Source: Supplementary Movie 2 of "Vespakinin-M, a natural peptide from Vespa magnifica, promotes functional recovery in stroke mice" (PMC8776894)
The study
The authors test VK, a bradykinin-like peptide, in a mouse model of ischaemic stroke and in cultured cells, including where the peptide goes in the brain and in cells. For the cell imaging they use HT22 mouse hippocampal neuronal cells put through oxygen-glucose deprivation and reoxygenation, a culture model of stroke and reperfusion.

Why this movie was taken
It is the negative control for a companion movie of FITC-labelled VK. Here the cells receive the dye FITC without VK; that these control cells also had the deprivation treatment is likely but not stated outright. Single panel, live confocal microscopy (Zeiss LSM 880). Green is presumably FITC fluorescence and grey the transmitted-light image of the cells; the paper does not spell this out. The printed clock runs from 0 to 1 h 29 min 47 s over 10 frames, so about 10 min apart if evenly spaced. Scale bar 10 µm.

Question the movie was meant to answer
Where is the dye relative to the cells when it is not attached to the peptide, and does this change over about 90 min?

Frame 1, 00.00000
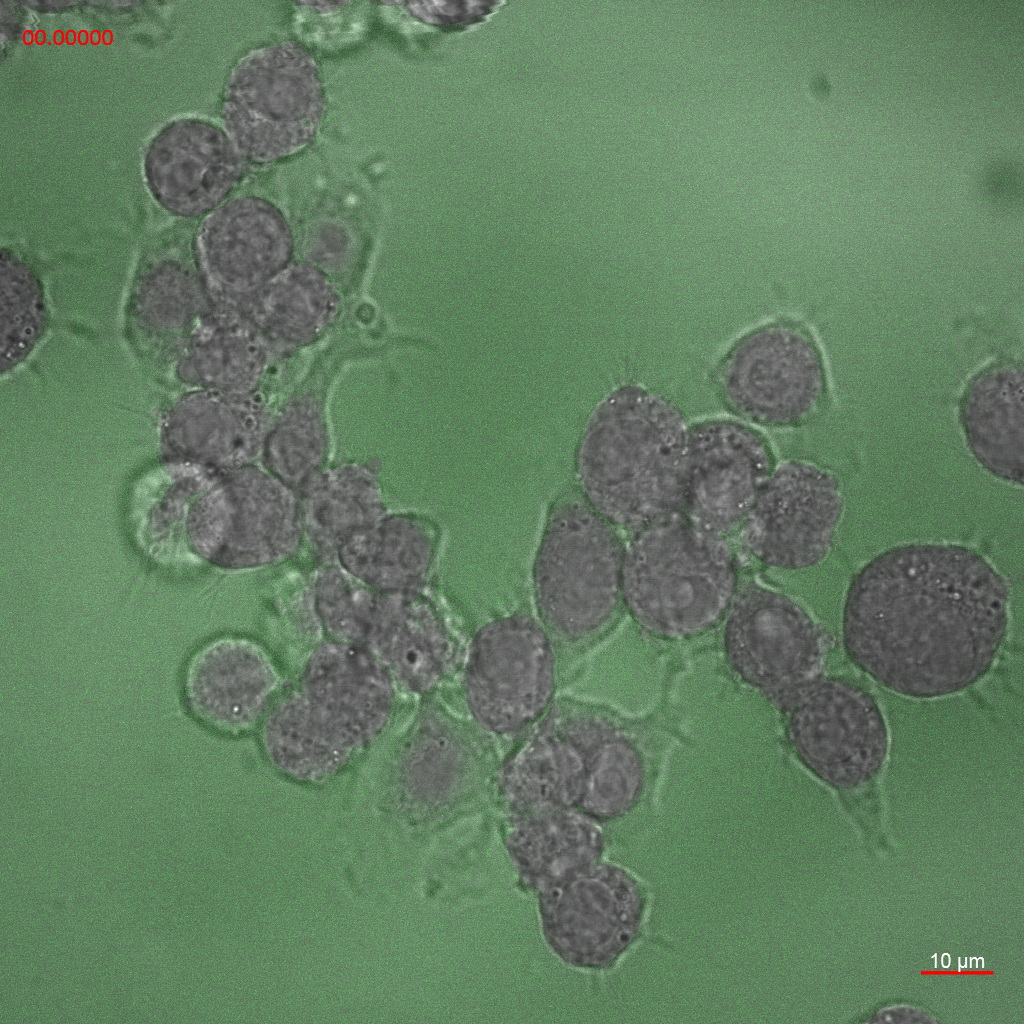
HT22 hippocampal neuronal cells sit in medium containing FITC, and at the clock's zero their plasma membranes are keeping the dye out: the presumed FITC signal fills the space around the cells, while nearly every cell body is a dye-poor void at about 5% of the medium level, with no clear rim or bright internal spots. Unmodified fluorescein is known to cross membranes poorly [PMC9297387], and FITC is mostly a dianion at neutral pH [pKa about 6.3, PMC5727509]. It could still enter by fluid-phase endocytosis, through damaged membranes, or after its isothiocyanate group reacts with surface amines. This control therefore asks whether dye without VK gets in over about 90 min. Weak signal would not exclude uptake, because FITC dims in acidic compartments [PMC5727509].

Most cells are rounded, about 12–15 µm across, and clumped, with thin filopodia or retraction fibres; some keep tapered processes or flat skirts. Rounding fits deprivation stress, but recent plating or weak adhesion could also cause it. Many cells retain smooth outlines, and several show a discernible nucleus, so their exclusion of dye suggests intact membranes. The thin skirts do show signal, probably because the optical section includes medium above them. A few cells contain vacuole-like granules. One cell at the left cluster's edge adjoins a pale, blurred, cell-sized round body that leaves little void in the FITC signal. It is probably a rounded cell perched above the optical section; a leaky or swollen cell is the alternative.

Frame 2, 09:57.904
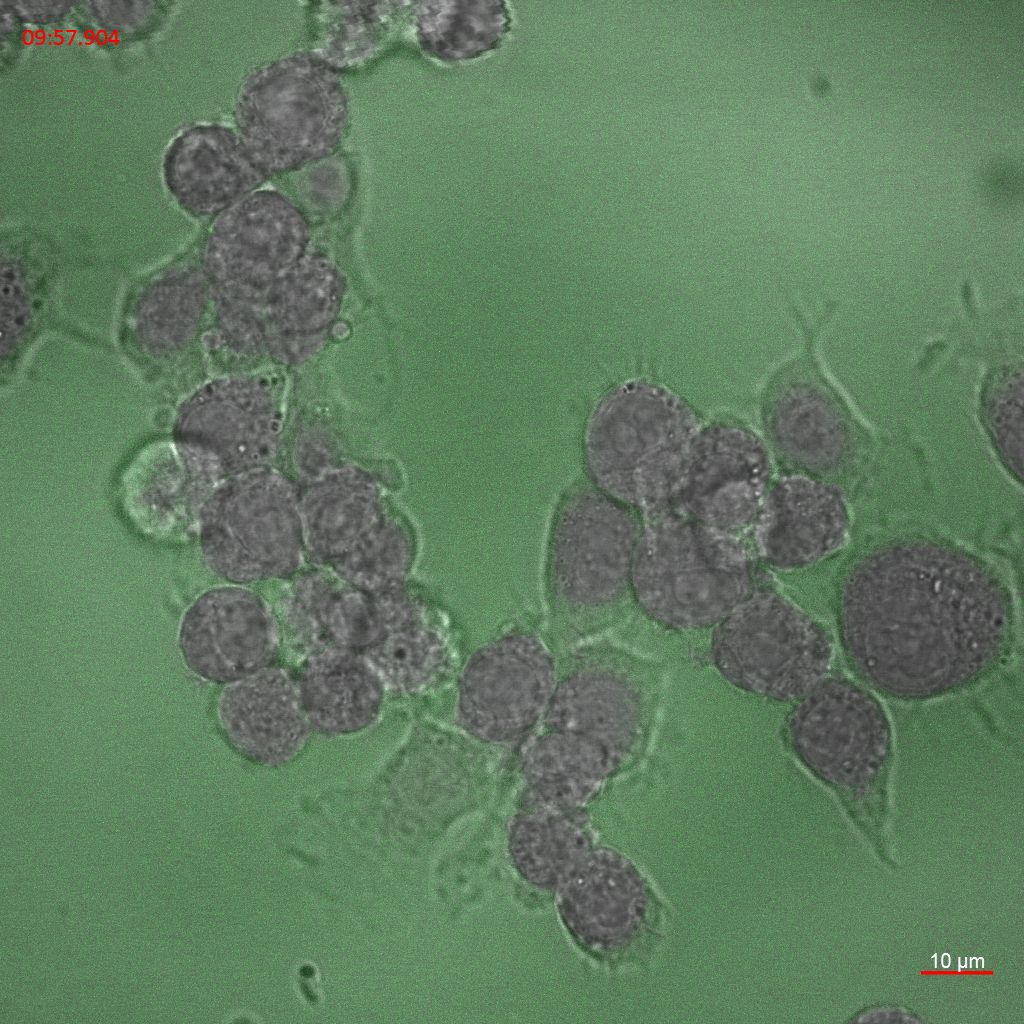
HT22 cells keep excluding FITC while they crawl, regroup and change shape, so over these 10 min their membranes hold as a barrier in motile cells. Most bodies remain dye-poor, with no new signal at their rims or in internal spots. The large cell on the right barely moves while its neighbours shift by several micrometres, so this is cell movement rather than stage drift. It probably reflects actin remodelling and changing adhesion.

The once-rounded cell above the right cluster has flattened and put out a long, forked process, and the cell at the left edge now shows a flat skirt with processes. So rounding is reversible in at least some cells, which fits re-adhesion or recovery better than irreversible injury. A loose round cell beside the lower left cluster has apparently joined it and become a sharper, darker void, probably as it settled into the optical section.

One flat cell below the left cluster has lost its dye-poor centre, its FITC signal rising from about 10% to 70% of the medium level. Thinning, which lets more medium into the optical section, probably explains this, but a leaky membrane remains possible. The pale round body persists.

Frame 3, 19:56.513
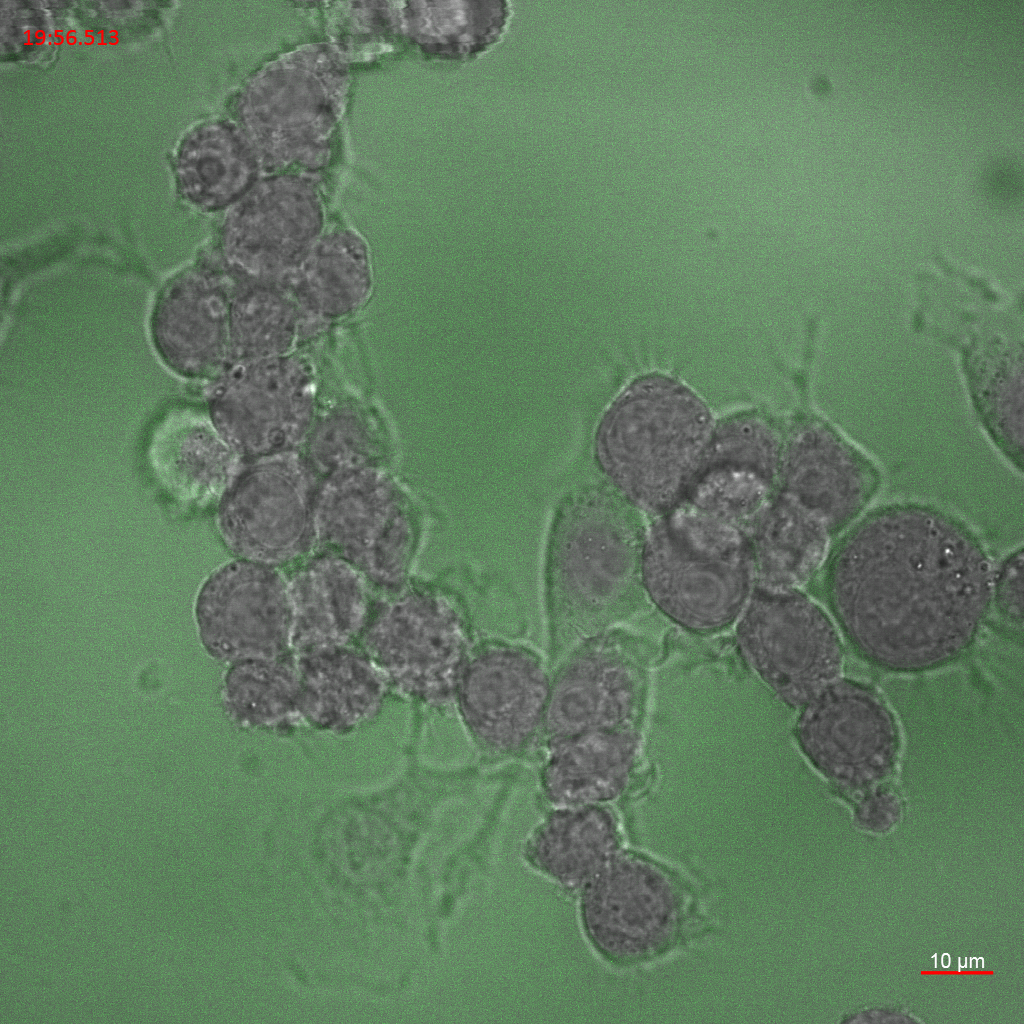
HT22 membranes still hold FITC out at about 20 min: most bodies stay dye-poor, with no clear signal at rims or in internal spots, even as the cells strongly remodel.

Spreading now helps explain the apparent exceptions. The elongated cell on the left flank of the right cluster has flattened, and its dye-poor zone has shrunk to the thick centre around the nucleus, as expected if medium above thin cytoplasm enters the optical section. The flat cell below the left cluster appears to have crawled about 10 µm away, which favours thinning over a lethal leak.

Other cells contract. The forked cell has pulled into the right cluster, and the tapered cell below it has lost its tail, leaving a small round body at that pole, probably a retracted process or a bleb. Several lower cells of the left cluster now have knobbly surfaces, and one looks smaller. Cortical actomyosin contraction could cause this, as could early injury, but they still exclude dye.

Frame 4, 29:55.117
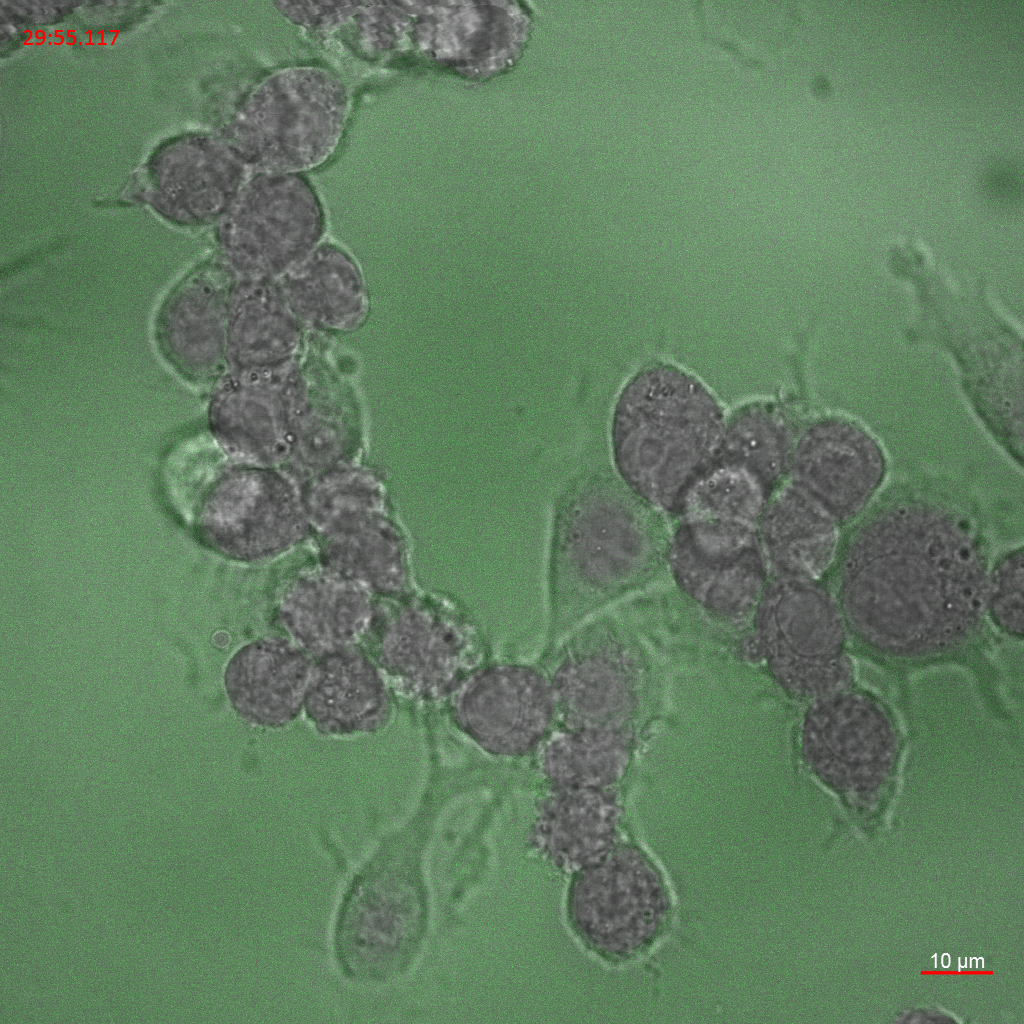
HT22 cells still exclude FITC at about 30 min, and the flat cell below the left cluster now gives the best evidence that its apparent filling came from thinning. It has moved roughly another 10 µm, drawn into a teardrop trailing a long process back to the cluster, and partly regained a dye-poor centre, falling from about 75% to 25% of the medium signal. A leaky cell would not be expected to do that. Thickening probably pushes medium out of the optical section again.

Surface blebbing also looks dynamic. The lowest cells of the left cluster look smoother, although neighbours have shifted so much that identities are uncertain, while the cell to their right and one in the lower chain are rougher, with small knobs. Local actomyosin contraction followed by cortical repair would fit; early injury in the rough cells is not excluded.

The tapered cell has lost its small terminal body and regained a pointed tip, so that body was probably retracted cytoplasm. The large right cell has begun to flatten at its edges. The pale body now overlaps the cell below it, while medium-level FITC fills the section under its free part, so it probably is a cell riding on its neighbours.

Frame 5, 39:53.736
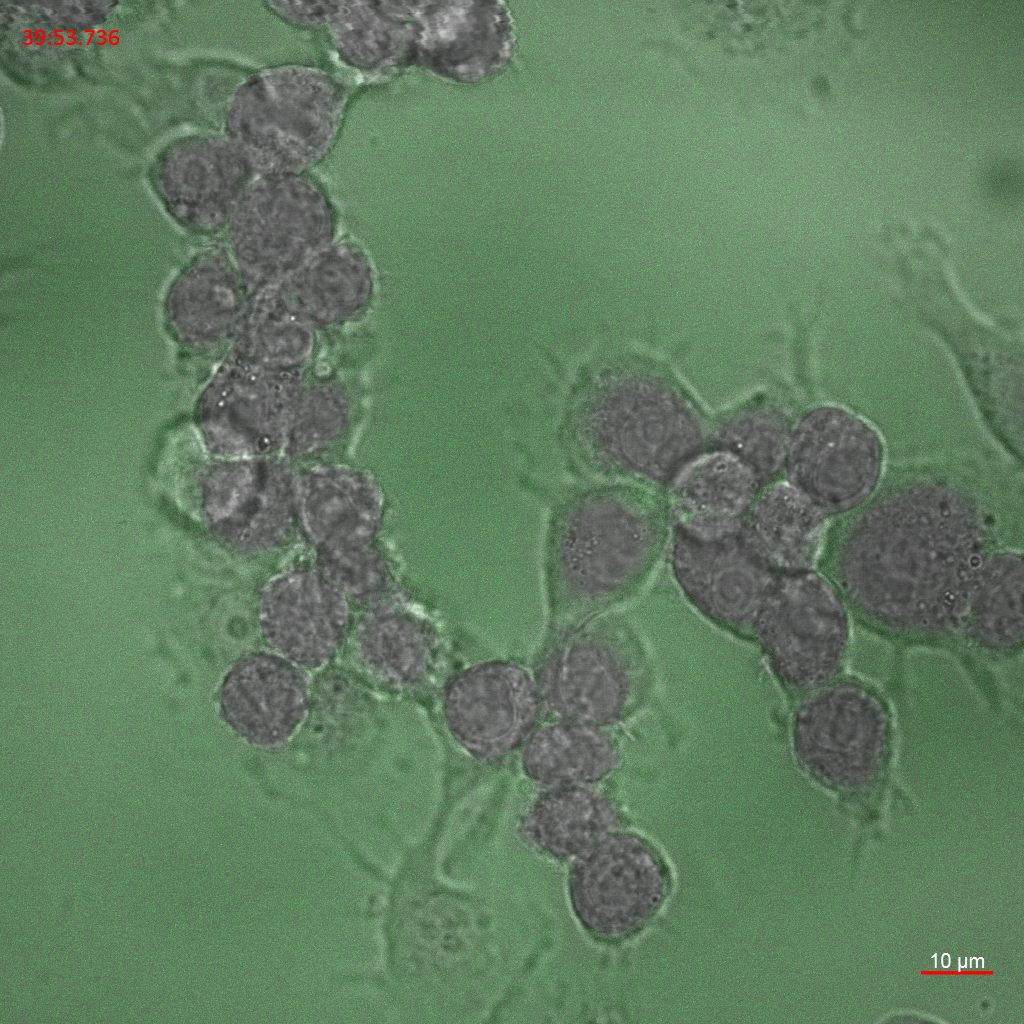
HT22 cells are now spreading more widely, yet their membranes still exclude FITC at about 40 min, with no clear signal at rims or in internal spots. The right-hand cell of the lowest pair in the left cluster has gone from a compact, dye-poor body to a thin granular patch with a broad, faint skirt. Actin-driven spreading fits this best; lysis could also erase the void, but would not readily explain an extended skirt. The large oval cell atop the right cluster has also put out a flat margin.

Dye-poor areas shift both ways. The migrating flat cell has respread and lost its dark centre, while the flat cell flanking the right cluster and one in the left cluster's middle have enlarged theirs. This reversibility favours changing cell thickness over dye entry, although uptake in the thinnest cells cannot be excluded.

Several rough cells now look smoother, but the one at the left cluster's bend keeps its knobs and looks smaller, so injury there remains possible.

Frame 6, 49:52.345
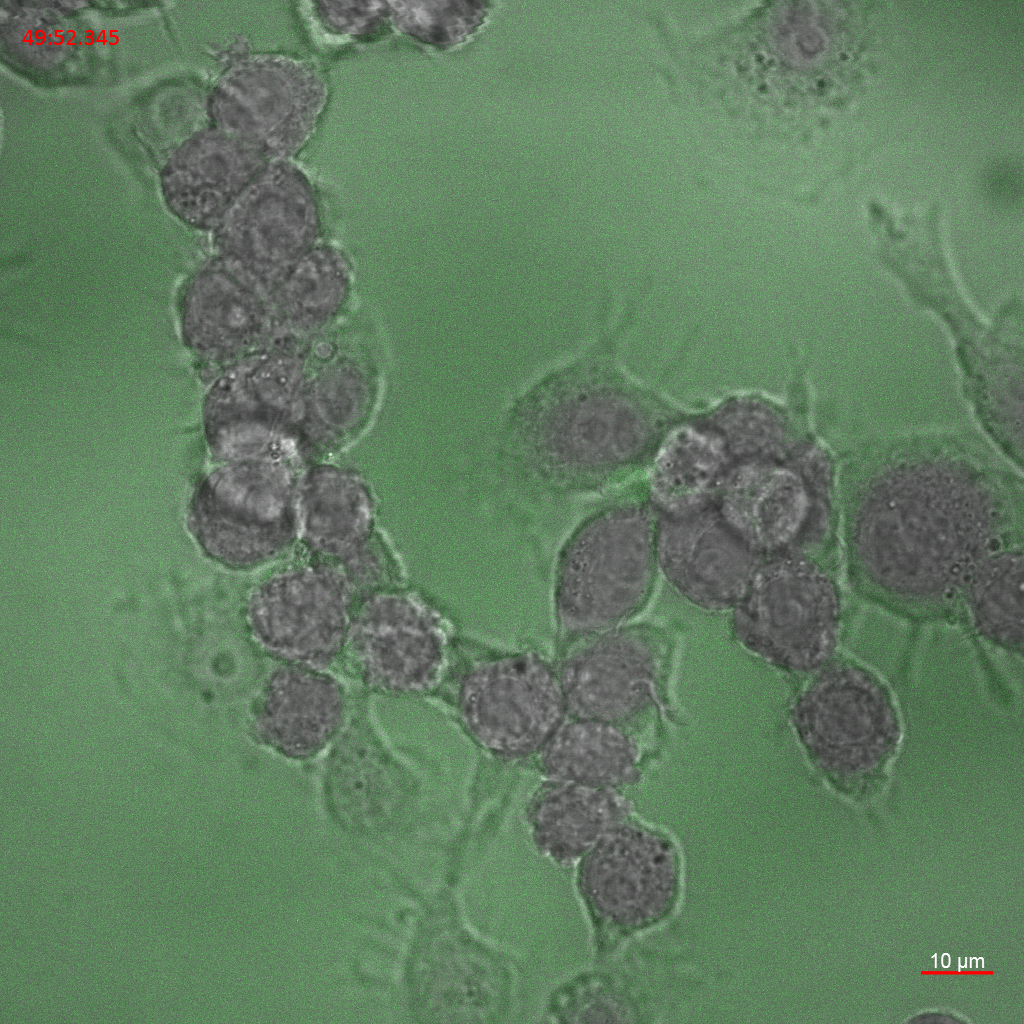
HT22 cells in the right cluster keep compacting and climbing over one another, while their bodies still exclude FITC at about 50 min. A pale cell that already lay across the cluster now overlaps the formerly smooth, round upper-right cell, which has darkened and slid partly beneath it. Cell-cell adhesion plus actomyosin contraction probably drives this. A FITC streak in the crevice between this cluster and the two flatter cells beside it has brightened to about a quarter above the local medium; trapped medium or dye bound to surface protein would fit better than uptake.

Spreading and contraction continue in parallel: the oval cell flattens further, exposing its nucleus, while the flanking cell draws into a spindle with a larger dye-poor body. The thin granular cell below the left cluster has apparently crawled roughly 10 µm, which argues against lysis.

The knobbly cell at the bend looks larger again, weakening the injury reading. The pale body has left the left cluster's outer edge, and bright patches now straddle the two cells it adjoined, whose dye-poor bodies persist in the section below. It has probably climbed onto them, which would mean a motile cell rather than a dying bleb.

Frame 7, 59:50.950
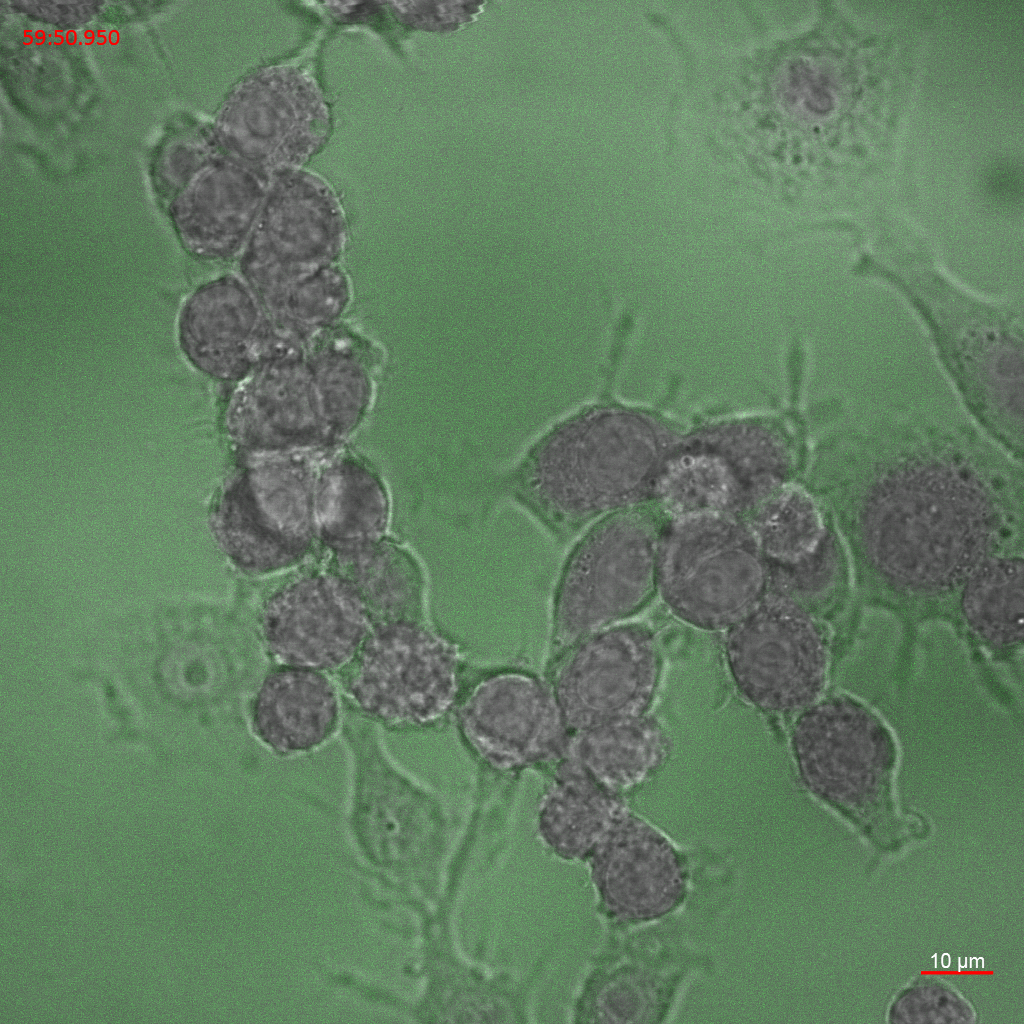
HT22 cells still keep FITC out at about one hour, and several flattened cells have now rounded back up, strengthening the view that their dye-filled margins reflect thinness rather than leakage. The oval cell atop the right cluster, which had been spreading, has drawn in its skirt and regained a broad, sharply bounded dye-poor body. The skirted cell below the spindle-shaped one has likewise become compact, with a clear nucleus. Actomyosin contraction and partial loss of adhesion would probably do this.

The FITC streak in the crevice has faded as these cells moved, with no bright spots appearing in the cells beside it. That favours trapped or loosely held dye, though weak uptake is not excluded.

Cells keep overlapping in both clusters. In the left one the bright patches have shifted several micrometres inward and now straddle two side-by-side dye-poor cells, as expected if the overlying pale cell is still crawling across them. The lowest cell of the right cluster has extended a tail with a rounded tip, while the thin granular cell below the left cluster has crawled on and grown more processes, so it is still behaving as a live cell.

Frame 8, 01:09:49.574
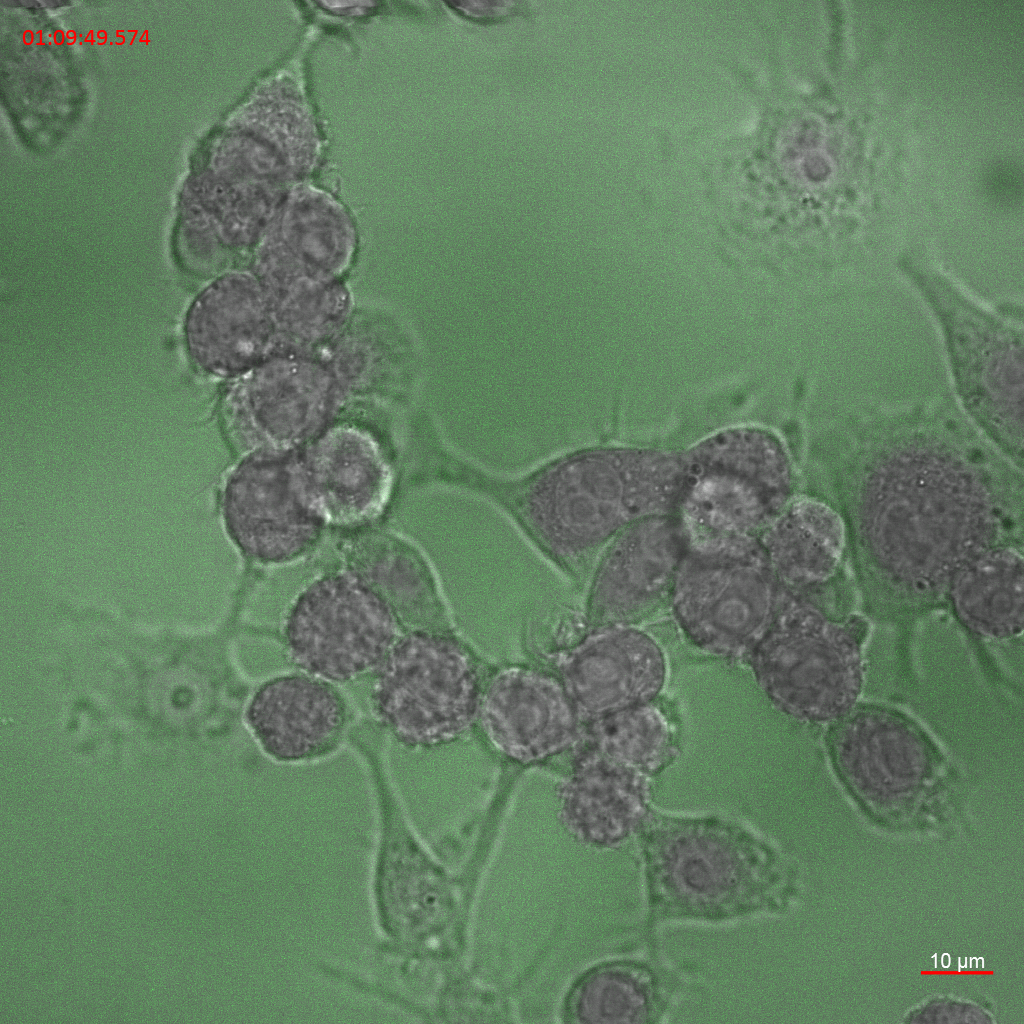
HT22 membranes still exclude FITC at about 70 min, while several compact cells spread and re-expose their nuclei. The lowest cell of the chain has moved several micrometres out and flattened, leaving a dye-poor zone mainly around its nucleus. The tailed cell below the right cluster has likewise lost its distinct tail and gained a thin margin. Actin-driven protrusion and new adhesion probably drive this, while a basal neighbour does the reverse, contracting into a sharply bounded body.

The oval cell atop the right cluster has elongated and sent a process toward the left cluster, where a neighbour has apparently flattened into a faint skirt.

The cell at the bend and those beside it stay rough, and one lower in the chain is now knobbly. Cortical blebbing or ruffling fits, but sublethal stress is possible; their dye-poor bodies argue against rupture. In the left cluster a bright-rimmed round cell now sits on the inner flank, and the bright patches are gone from the cell it was probably crossing. This is probably the pale cell, after travelling about 20 µm across its neighbours in 40 min; the cell already there rising from the dish is the alternative. It shows only a small, irregular dye-poor core, as expected for a cell mostly above the section.

